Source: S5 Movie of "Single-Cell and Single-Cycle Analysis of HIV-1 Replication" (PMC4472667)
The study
The authors use time-lapse fluorescence microscopy of single infected cells, with flow cytometry and western blots of cell populations, to time the late steps of one round of HIV-1 replication.

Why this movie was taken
It is example 1 of an MT4 cell (human T-cell line) stably expressing mCherry fused to APOBEC3G (A3G), a host antiviral protein (red). The cell was infected with HIV-1(Nef:GFP), a single-cycle virus with functional Vif (a viral accessory protein) and GFP in place of nef, so green reports early viral gene expression. Cells were stuck to a coated glass-bottom dish. Layout: upper left GFP; upper right mCherry (RFP channel); lower right both fluorescent channels overlaid; lower left the overlay on the transmitted-light (DIC) image. The printed clock runs from 21:20 to 45:07, apparently hours:minutes after infection; the paper gives 2–5 min between images. No scale bar is given.

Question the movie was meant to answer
How do the levels of the viral reporter and of mCherry-A3G behave over time in one infected cell, and how are they related in time?

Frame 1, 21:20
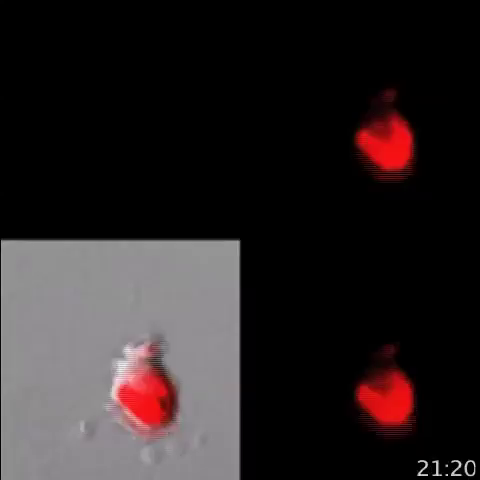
This is a single human T cell carrying both sides of a contest: its stably expressed mCherry-A3G and, presumably, an HIV-1 provirus not yet visibly expressed. From other work, A3G is a mainly cytoplasmic cytidine deaminase that packages into budding virions and mutates viral DNA made in the next target cell. Vif counters it in the producer cell by joining CBFβ and a cullin-5 ubiquitin ligase, which marks A3G for proteasomal destruction. GFP, in place of nef, comes from fully spliced early transcripts and needs no Rev; Vif mRNA keeps an intron and depends on Rev for efficient export. GFP should therefore rise first and mCherry-A3G fall afterward, and the movie tests that order and spacing in one cell.

At 21:20 the cell is still in the state before detectable viral expression: GFP is absent while mCherry-A3G is abundant, so Vif has not visibly depleted it. The infection may be latent or just before Tat-driven amplification; GFP maturation also delays its appearance. A3G fills most of the cell body but is weaker in a notch, probably where the nucleus excludes it, and in the narrow protrusion at one end, which is probably just thin. The mCherry signal looks saturated, so early modest losses could go unseen.

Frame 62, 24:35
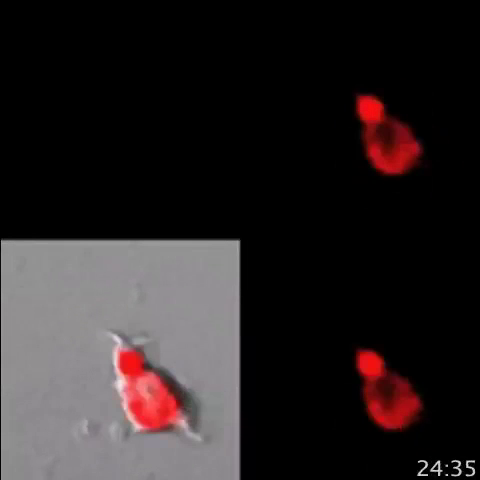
The cell is still before detectable viral expression: GFP stays absent for these three hours while mCherry-A3G remains abundant. What changes is the cell's shape. It rounds up, pushes out ruffled protrusions on different sides in turn, and by 24:35 has stretched into a body with a knob and thin processes at both ends. This probably reflects actin-driven protrusion and actomyosin contraction in a motile T cell that repeatedly repolarizes while stuck to the dish, with no sign of a viral effect.

A3G is carried along with the cytoplasm, so it now looks bright in the knob and dimmer in the body. That dimming is unlikely to be Vif-driven loss: the body also dimmed around 21:52, when a similar knob formed, and was bright again by 22:24. Changing thickness or focus is more likely. The dark centre surrounded by A3G is now a better candidate for the nucleus; the earlier notch may instead have been thin cytoplasm near a protrusion.

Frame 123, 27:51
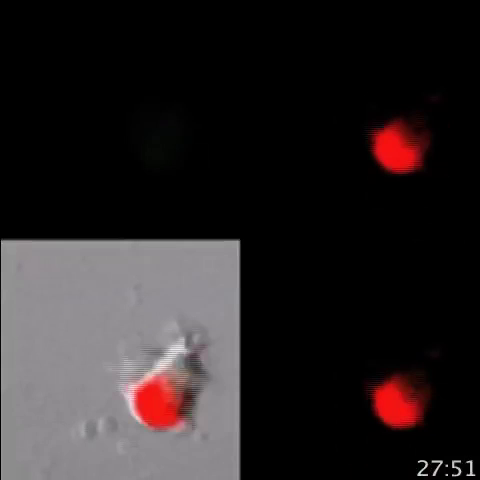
The provirus has probably just become visibly active: a very faint GFP haze lies over the cell at 27:51, barely hinted at by 27:19 and absent before. From other work, once enough Tat accumulates it boosts transcript elongation and feeds back on its own production, so fully spliced mRNAs, including the one encoding GFP here, can climb quickly. Because GFP must be translated and mature, transcription must have begun earlier. The signal is close to the detection limit, so a continued rise is needed to confirm it.

A3G has not visibly fallen. The body regained its bright signal by 25:07, which supports reading its earlier dimming as a shape or focus effect. Vif may still be too scarce to deplete A3G, or early loss may be hidden by saturation. The cell keeps rounding and repolarizing, and at 27:51 A3G is concentrated in the body, weak toward the extended protrusion. That weak side is probably thin cytoplasm or nucleus, since A3G stays bright elsewhere.

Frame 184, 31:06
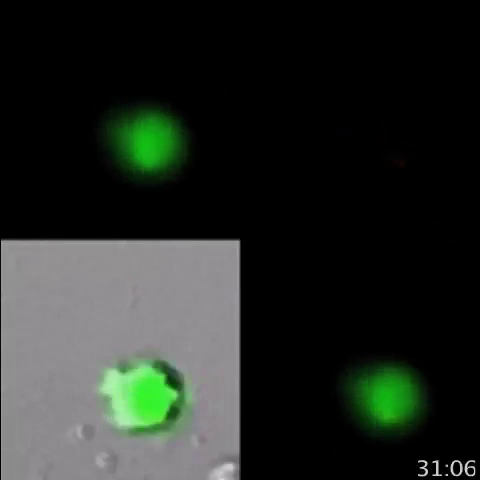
The cell has passed from early to Rev-dependent viral expression, and Vif is very probably destroying its A3G. GFP climbs steadily from 27:51, confirming that the faint haze was real, and the climb slows only as 31:06 approaches. Whole-cell mCherry-A3G holds until about 29:00, is down by a tenth at 29:11, by roughly a third at 30:02, to half at 30:09 and to a tenth at 30:38, then is almost gone at 31:06. The fall thus starts about two hours after GFP becomes detectable and is mostly over within an hour and a half.

That delay fits Rev having to accumulate before it can export *vif* mRNA. The steep end of the fall suggests that, once enough Vif is present, A3G is degraded far faster than it is remade. Saturation could hide an earlier start, and the display's low cutoff may exaggerate the abruptness.

A GFP-negative neighbour at the field edge is brightly mCherry-positive at 30:02, while this cell is dimming, so bleaching or a detection failure is unlikely. Leakage through a ruptured membrane is unlikely too, because GFP keeps rising inside the cell, which still changes shape. Proteasomal degradation itself is inferred, not seen.

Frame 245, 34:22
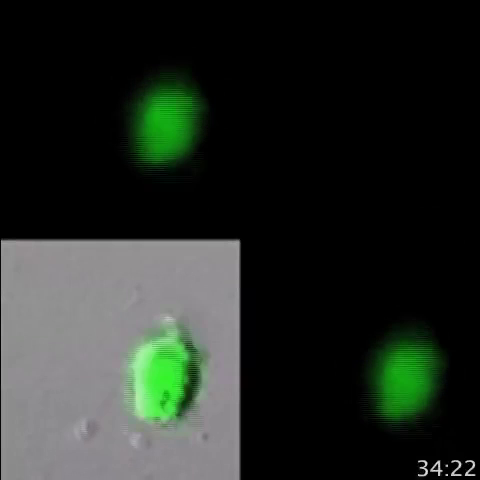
The cell has settled into a state without visible A3G recovery, as expected if Vif keeps destroying newly made protein. The last trace of mCherry-A3G in this cell is gone by 31:38 and does not return through 34:22, although the cell presumably still makes it from its stable transgene. At 32:46 another cell at the field edge, with no visible GFP, shows detectable though dim mCherry. That again weighs against a general detection failure or bleaching and points to an event within the infected cell.

GFP accumulation nearly stops just as A3G vanishes: whole-cell GFP climbs fast until about 31:30, then gains only about 2–3% an hour, a tenth of its earlier pace. The peaks when the cell rounds up, as at 32:11, and the dimmer stretched shapes mostly reflect thickness or focus, because the whole-cell signal changes much less than the local brightness. The slowdown could mean Rev is exporting more intron-containing RNA at the expense of fully spliced messages, but this is a guess. GFP is usually long-lived, so its level alone does not show that it is still being made. The cell keeps extending ruffled protrusions and retains GFP, so it remains alive and intact.

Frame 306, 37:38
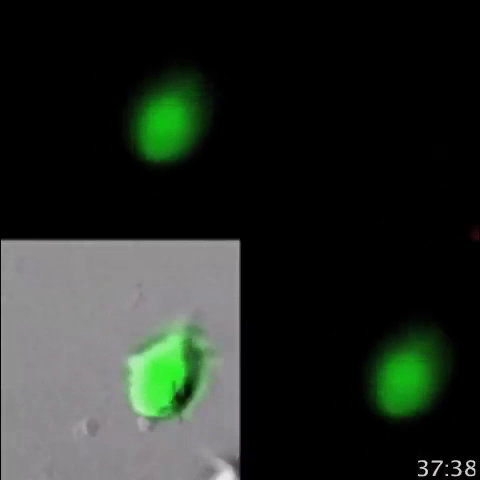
The infected cell stays cleared of A3G and briefly touches a neighbour that still has its own. At 36:53 a mCherry-positive neighbour reaches in from the field edge, and its process appears to meet one from the infected cell. The infected cell, stretched at 36:46, has rounded up at the contact; by 36:59 the two have parted. From other work, HIV can pass between T cells at lasting contacts, but this one lasts minutes, and the neighbour shows no GFP in the following half hour.

No mCherry-A3G reappears in the infected cell through 37:38, about six hours after its last trace, so Vif is probably still destroying newly made copies. Neighbours at 34:54 and from 36:49 to 37:20 carry visible mCherry but no detectable GFP, which strengthens the case that the loss is specific to this cell. Any virions it assembles now should contain little A3G, although budding cannot be seen here.

Whole-cell GFP is nearly flat, gaining only about 1% an hour. It is brightest when the cell rounds up near 37:05 and dimmer as the cell spreads, so thickness and focus explain most of the swings. The near-plateau suggests little new synthesis from fully spliced RNA, consistent with, but not proof of, the Rev-driven shift.

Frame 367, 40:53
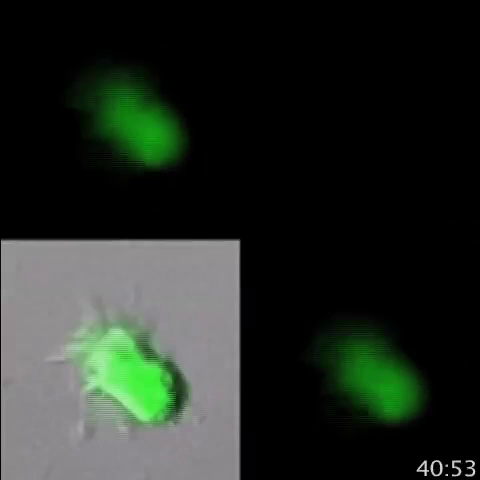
The infected cell stays in its A3G-depleted state, now more than nine hours after the last visible trace. No mCherry-A3G returns at any point through 40:53, even when the cell rounds up and thickens, so thinness cannot explain its absence. Because the stable transgene presumably still makes A3G, Vif probably continues to remove it, although a trickle below the display cutoff would be missed.

Whole-cell GFP creeps up by just under a tenth over these three hours, so the reporter is probably still being made slowly. Its local brightness follows shape instead: GFP is concentrated when the cell rounds at 38:42, then more dilute as the cell elongates through 40:53, which looks like the same reporter spread through a longer, thinner body.

The cell shifts its protrusions to the opposite flank, and by 40:53 one end bears fine spikes, probably filopodia or retraction fibres, so its cytoskeleton remains active. It has not visibly divided in over 19 hours. From other work, Vpr can arrest cells in G2 (PMC3899331) and Vif can block them in mitosis (PMC11906157), but this wait is too short to show arrest.

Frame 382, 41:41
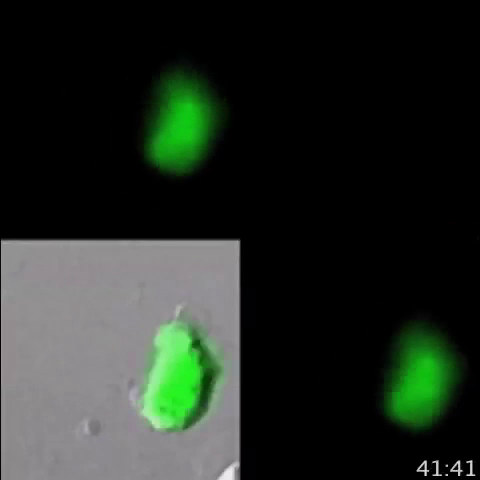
The infected cell remains motile and A3G-depleted, and this interval mainly shows its cortex remodelling. By 40:59 it has pulled in the spiky, spread end seen at 40:53. It then stretches again until 41:25, shortens at 41:32, and by 41:41 has swung its long axis around and lost most of its spikes. The body moves away from the flank that bore the spikes, so some were probably retraction fibres left by a withdrawing edge, although filopodia remain possible. Cycles of actin protrusion and actomyosin contraction would explain these changes.

GFP dims as the cell lengthens and is brighter in the more compact cell at 41:41. Swings within minutes are too fast for turnover of a stable reporter, so they probably reflect thickness or focus. Beneath them the whole-cell signal gains about 5% in 48 minutes, faster than in the preceding hours; that is close to its frame-to-frame scatter, but it could be the start of renewed accumulation. No mCherry-A3G returns, consistent with continued Vif activity. The neighbour entering at 41:41 shows no clear mCherry, but only a sliver is visible, so it cannot serve as a control.

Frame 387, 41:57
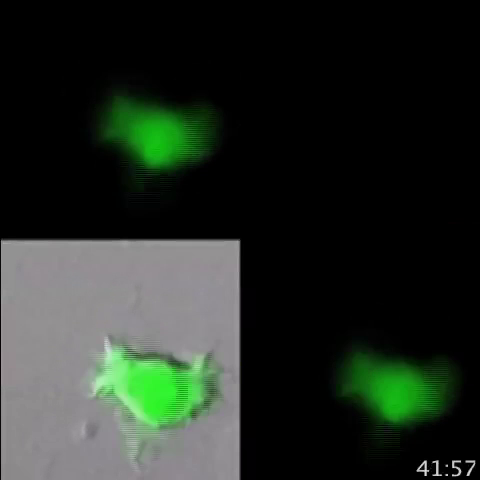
The infected cell abruptly reverses its polarity, so its cytoskeleton is still strongly active more than ten hours after A3G was lost. By 41:48 it stretches into a long body with a ruffled front at the field edge. By 41:54 it has pulled that end back and spread a broad, spiky protrusion from the opposite side, leaving points at both ends. A third, downward process is striped at 41:57 because interlaced frames are blended, so it probably belongs to the next time point. Several competing actin-rich fronts, with contraction withdrawing the losing one, would explain such a switch within minutes. Some spikes at the withdrawn end may be retraction fibres.

GFP is strongest in the compact, rounded body and faint in the new protrusions, as expected for a soluble reporter filling thick and thin regions. Its redistribution gives no evidence of new viral expression. mCherry-A3G remains undetectable even in the thick body, consistent with persistent Vif activity.

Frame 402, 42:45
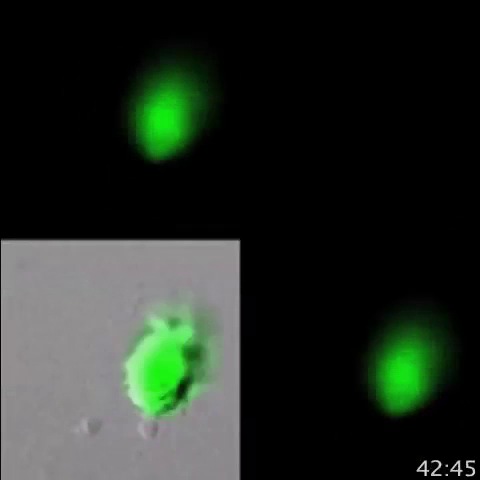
The infected cell keeps repolarizing without settling on one front, and its GFP begins to accumulate again, more than eleven hours after A3G became undetectable. By 42:04 the downward process seen only as stripes at 41:57 is fully formed and spiky, confirming that it was real, and the competing protrusion on the far flank is being withdrawn. The process retracts by 42:13, a broad veil then spreads from the side, and by 42:32 the body has stretched the opposite way before contracting at 42:39 and putting out ruffles at one end by 42:45. Short-lived actin-rich fronts pulled in by actomyosin contraction would explain this.

The nearer of two particles already lying beside the cell is overrun by the downward process, then re-emerges and shifts as the cell moves. It has no visible GFP, so it is probably debris being tugged.

GFP is strongest in the compact cell, as at earlier contractions, but shape is not the whole story: the whole-cell signal gains about a tenth in 48 minutes, in stretched as well as compact frames. New synthesis is the likeliest reason, although a slow focus change could contribute. mCherry-A3G stays absent even in this thick body, as expected if Vif persists.

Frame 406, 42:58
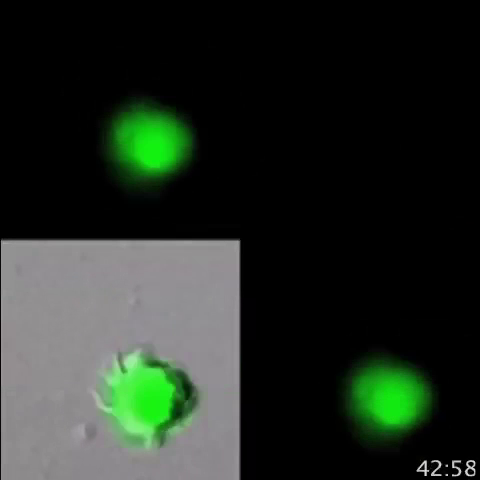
The infected cell switches from a single dominant front to activity around most of its rim, so its cortex is still strongly dynamic. By 42:52 it has lost the ruffles seen at 42:45 and stretched into an oblong body with a broad, ruffled end on the opposite side. By 42:58, within about six minutes, it has rounded up and shifted toward that end, with curved folds and spikes around much of its edge. Actomyosin contraction pulling in the elongated body while actin pushes out several competing ruffles would explain this. Mitotic rounding or early death could also round a cell, but such vigorous ruffling and retained GFP argue against both for now.

GFP is dimmer in the stretched cell and brightest over the rounded body, again as expected from thickness or focus rather than minutes-fast synthesis. mCherry-A3G remains undetectable even in this thick body, consistent with persistent Vif activity. The particle beside the cell is now hidden, probably overrun by the advancing edge; uptake cannot be judged.

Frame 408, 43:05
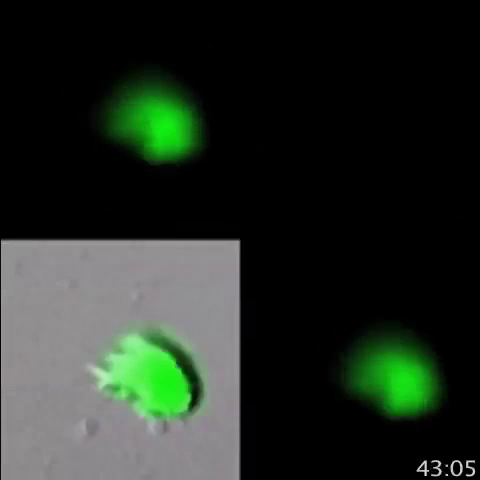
The infected cell breaks the near-symmetry it showed at 42:58 and polarizes again, so its rounding was a brief contraction rather than mitotic entry or death. Within seven minutes the ruffles around most of its rim have resolved into one broad, smooth, convex edge, with spikes confined largely to the opposite flank. The body shifts toward the smooth edge. Local actin assembly at a new front and actomyosin contraction at the rear would explain this. Many spikes are probably retraction fibres, but the farthest ones reach slightly beyond the former rim, so some may be filopodia or active ruffles.

GFP stays concentrated in the thick body and spreads faintly into the thinner spiky side, as expected for a soluble reporter in an intact cell. mCherry-A3G is still undetectable, consistent with sustained Vif activity.

A particle now lies at the edge the cell has withdrawn from. If it is the one hidden earlier, it was overrun rather than engulfed; a separate particle farther off was already visible at 42:58.

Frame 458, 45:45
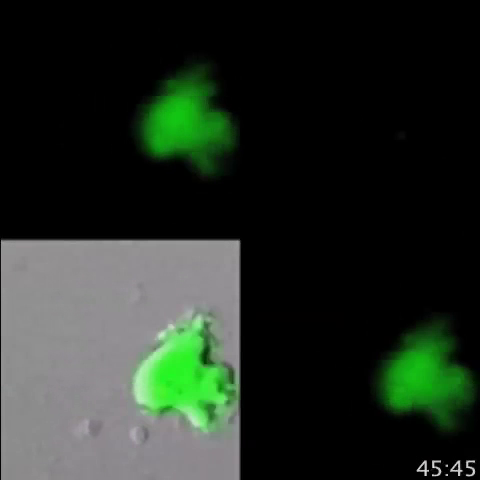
The infected cell ends this stretch spread into several competing lobes, still motile and still cleared of A3G about 14 hours after its last trace. By 43:30 it elongates with a ruffled end. It compacts by 43:59, then throws out processes in changing directions, and by 45:19 to 45:45 extends spiky lobes from one side while the opposite edge stays smooth. Actin assembly probably drives the lobes, with actomyosin holding in the smooth rear. The smooth edge I called a front at 43:05 may also have been a rear, since ruffling then led elsewhere.

GFP is brighter in compact shapes and dimmer when spread, but the whole-cell signal holds the higher level reached by 43:05, roughly a quarter above that at 40:53, and still edges up by about 2% an hour. Reporter synthesis has therefore probably resumed after the long near-plateau. Dim mCherry in a neighbour at 44:25 shows that A3G remains detectable, supporting continued Vif activity here. A barely visible mCherry speck over the cell at 45:45 could be an A3G focus, autofluorescence or noise, not evidence of recovery.

No division or lasting mitotic rounding has appeared in over 24 hours. That is compatible with Vpr-induced G2 arrest, but not proof of it.

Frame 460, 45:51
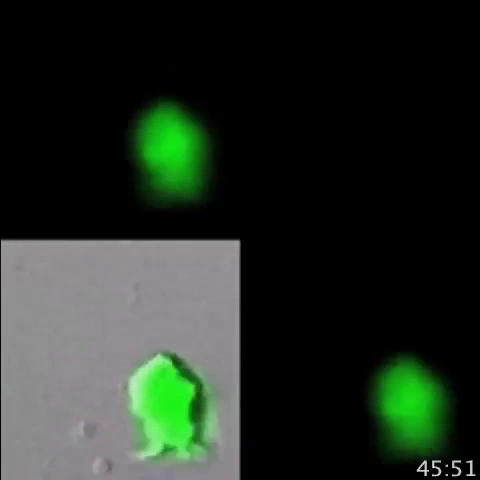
The infected cell repolarizes once more, abandoning its lobes within about six minutes and extending a new spiky foot from what had been a largely smooth flank. By 45:51 it has drawn the lobes into a compact, oblong body. As in earlier reversals, actomyosin contraction probably pulls in the losing protrusions while actin assembly builds the new front. This fits 45:45's smooth edge being only temporarily quiet rather than a fixed rear. A faint fringe on the withdrawn side could be thin membrane left behind or out-of-focus GFP.

The particle nearest the new foot is displaced while another stays put, so the advancing cell probably pushed it, although it may instead have been overrun and a different one exposed.

GFP is brighter at the centre of the compact body and fades into the thin foot, as expected from thickness in an intact cell. The mCherry speck is gone at 45:51, which favours noise or a focus leaving the imaging plane over A3G recovery; persistent Vif activity remains the likely reason A3G stays undetectable.

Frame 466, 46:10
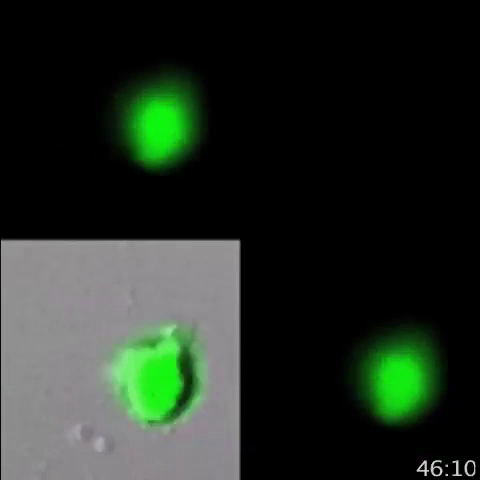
The infected cell abandons the spiky foot it had just built, so that foot was a brief probe rather than a lasting front. By 45:58 it has pulled into a nearly round body, with spikes on the adjacent flank facing the particles. By 46:04 it has narrowed, with processes at both ends, and by 46:10 it has compacted again, with ruffles on the side opposite the old foot and a smooth edge where the foot had been. Actomyosin contraction probably drives each compaction, while actin assembly restarts elsewhere. One particle ends closer to the other as the cell withdraws, which favours tugging through membrane contact over uptake.

GFP becomes intense over the rounded body within seven minutes, too fast for net synthesis and as expected from cytoplasm piling up in a thicker cell. The soft halo around it is probably out-of-focus light, which favours that reading of the earlier fringe. mCherry-A3G stays undetectable even at this thickness, consistent with continued Vif activity.

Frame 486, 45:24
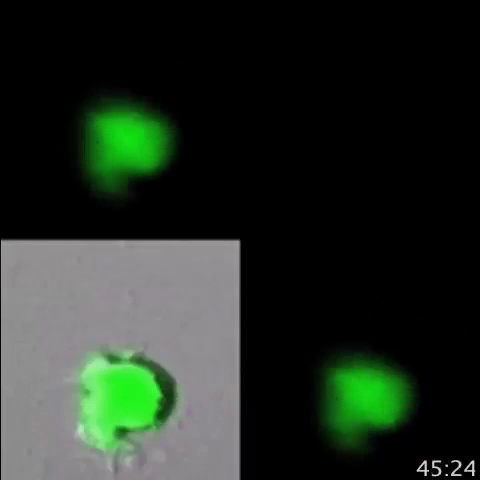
The infected cell keeps switching fronts while intact and cleared of A3G. In playback order, it sends out a side process at 46:20, spreads lobes from another flank by 46:33, then elongates behind a broad ruffled end at 46:43. It holds that axis, with spikes at the wide end and a smooth opposite tip, before shortening and putting lobes out toward the particles at 45:24. Competing actin-rich fronts, with actomyosin contraction at the smooth rear, would explain this.

The clock runs backward after 46:43, by nearly nine minutes per frame, yet the cell keeps adopting new shapes, and the cell at 45:50 does not match the one I described at 45:51. The label is therefore wrong rather than the movie rewound. At the steady pace it kept until then, the 45:24 frame would fall near 47:14.

GFP dims locally as the cell elongates and partly recovers as it compacts, while the whole-cell signal ends within about 5% of where it began. Thickness or focus thus sets the local brightness here, and no reporter is visibly lost. mCherry-A3G never returns, consistent with continued Vif activity.

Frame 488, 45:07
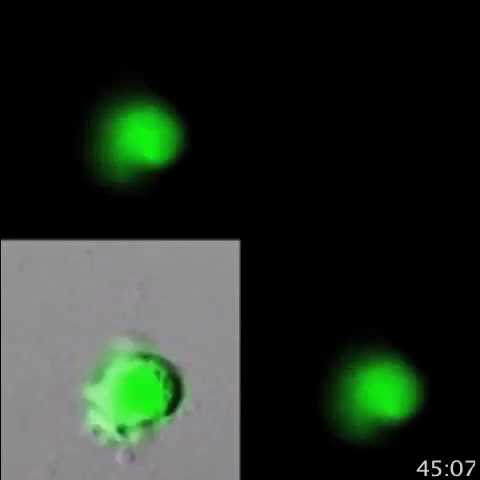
The infected cell gathers most of its cytoplasm into a rounder body and ends the movie still active, GFP-positive and cleared of A3G. The body moves slightly toward the smooth edge, while the opposite flank keeps thin, spiky lobes that are fainter in GFP. Actomyosin contraction probably drew cytoplasm out of the lobes, leaving ruffles and perhaps retraction fibres. Because the smooth edge advanced, I should not have treated it as a settled rear.

GFP brightens over the compact body as it fades in the lobes, while the whole-cell signal does not change, which fits redistribution rather than new synthesis in this moment. The unreliable clock here prevents a rate.

mCherry-A3G stays undetectable even in this thick body. Over the whole movie, GFP becomes detectable between about 27:15 and 27:51, and A3G falls from about 29:10 to 31:06 without visible recovery, as expected if Rev-dependent Vif follows early expression and keeps degrading A3G. GFP nearly levels off as A3G disappears, then rises again after about 41 hours, ending some 60% above that plateau. A Vif-deficient virus would test the cause of the A3G loss; GFP retention and ruffling argue against lysis by the end.

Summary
The infected T cell starts with abundant mCherry-A3G and no visible GFP. GFP, made from fully spliced early viral RNA, first becomes detectable at about 27:15, is faint at 27:51 and climbs fast until about 31:30. Whole-cell mCherry-A3G holds until about 29:00, is halved at 30:09, down to a tenth at 30:38 and nearly gone at 31:06. From other work, Vif comes from partially spliced RNA that needs Rev for export (PMC4009778), and Vif then directs A3G to the proteasome; that chain fits the delay but is not seen here. From 31:38 A3G never visibly recovers, presumably because Vif keeps destroying new copies. Whole-cell GFP then gains only 1–3% an hour for about nine hours, rises again at roughly 12% an hour between about 41:10 and 42:45, and ends some 60% above the plateau. Minute-scale GFP swings mostly follow cell thickness or focus. The cell ruffles and repolarizes to the end, so it stays intact. The printed clock runs backward after 46:43; at its earlier pace the movie would end near 47:20.

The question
The movie answers the timing clearly for this cell, but the cause only partly. GFP comes first; A3G starts to fall about two hours later, is halved after about three hours and is essentially gone within four. The two then stay opposite to the end. In a second A3G cell from the same study (S6 movie), GFP appears near 15:33 and A3G is gone by about 18:10, so the order repeats though the fall is more gradual. In a cell whose GFP instead marks the late protein Gag (S7 movie), A3G is largely lost, near 24:20, as that signal first appears, which places A3G loss between early and late expression. GFP-negative neighbours with mCherry, including one at 30:02 during the fall and others up to 44:25, argue against bleaching. Saturated mCherry may hide earlier loss, the display cutoff may sharpen the fall, and GFP maturation delays its onset. Vif's role needs a Vif-deficient control.

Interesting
1. A3G falls from half to a tenth in about half an hour after hours of stability. This could mean a Vif threshold, above which degradation outruns synthesis. Moderately sure of the abruptness, less of a threshold, because the second A3G cell declines more gradually. Test: unsaturated imaging with tagged Vif, and a proteasome inhibitor.

2. GFP accumulates in two phases, slowing about tenfold as A3G disappears and resuming near 41 h. In a sibling movie (S1), GFP likewise levels off about when tagged Gag starts to rise, so Rev may be diverting RNA from full splicing. Sure of the slowdown and fairly sure of the later rise, which appears in spread and compact shapes alike; unsure of either cause. The rise could reflect more viral transcription, since the HIV promoter is reported most active in G2 (PMC3899331), or a slow focus change. Test: a destabilized GFP, integrated intensity through the cell's depth, and single-molecule RNA imaging of spliced and unspliced messages.

3. The cell shows no division in over 24 hours yet keeps switching fronts. Vpr-induced G2 arrest is possible; Vif has been reported to stall cells in mitosis instead (PMC11906157), and no lasting mitotic rounding appears. Lack of division alone proves little: in the S1 movie a GFP-negative sister cell also goes about 18 hours without visibly dividing. The persistent ruffling suggests intact actin dynamics, perhaps because Nef, known to disturb them (PMC2075162), is absent. Sure of the behaviour, unsure of either cause. Test: a cell-cycle reporter with Vif/Vpr mutants, and tracking against uninfected and Nef-positive cells.

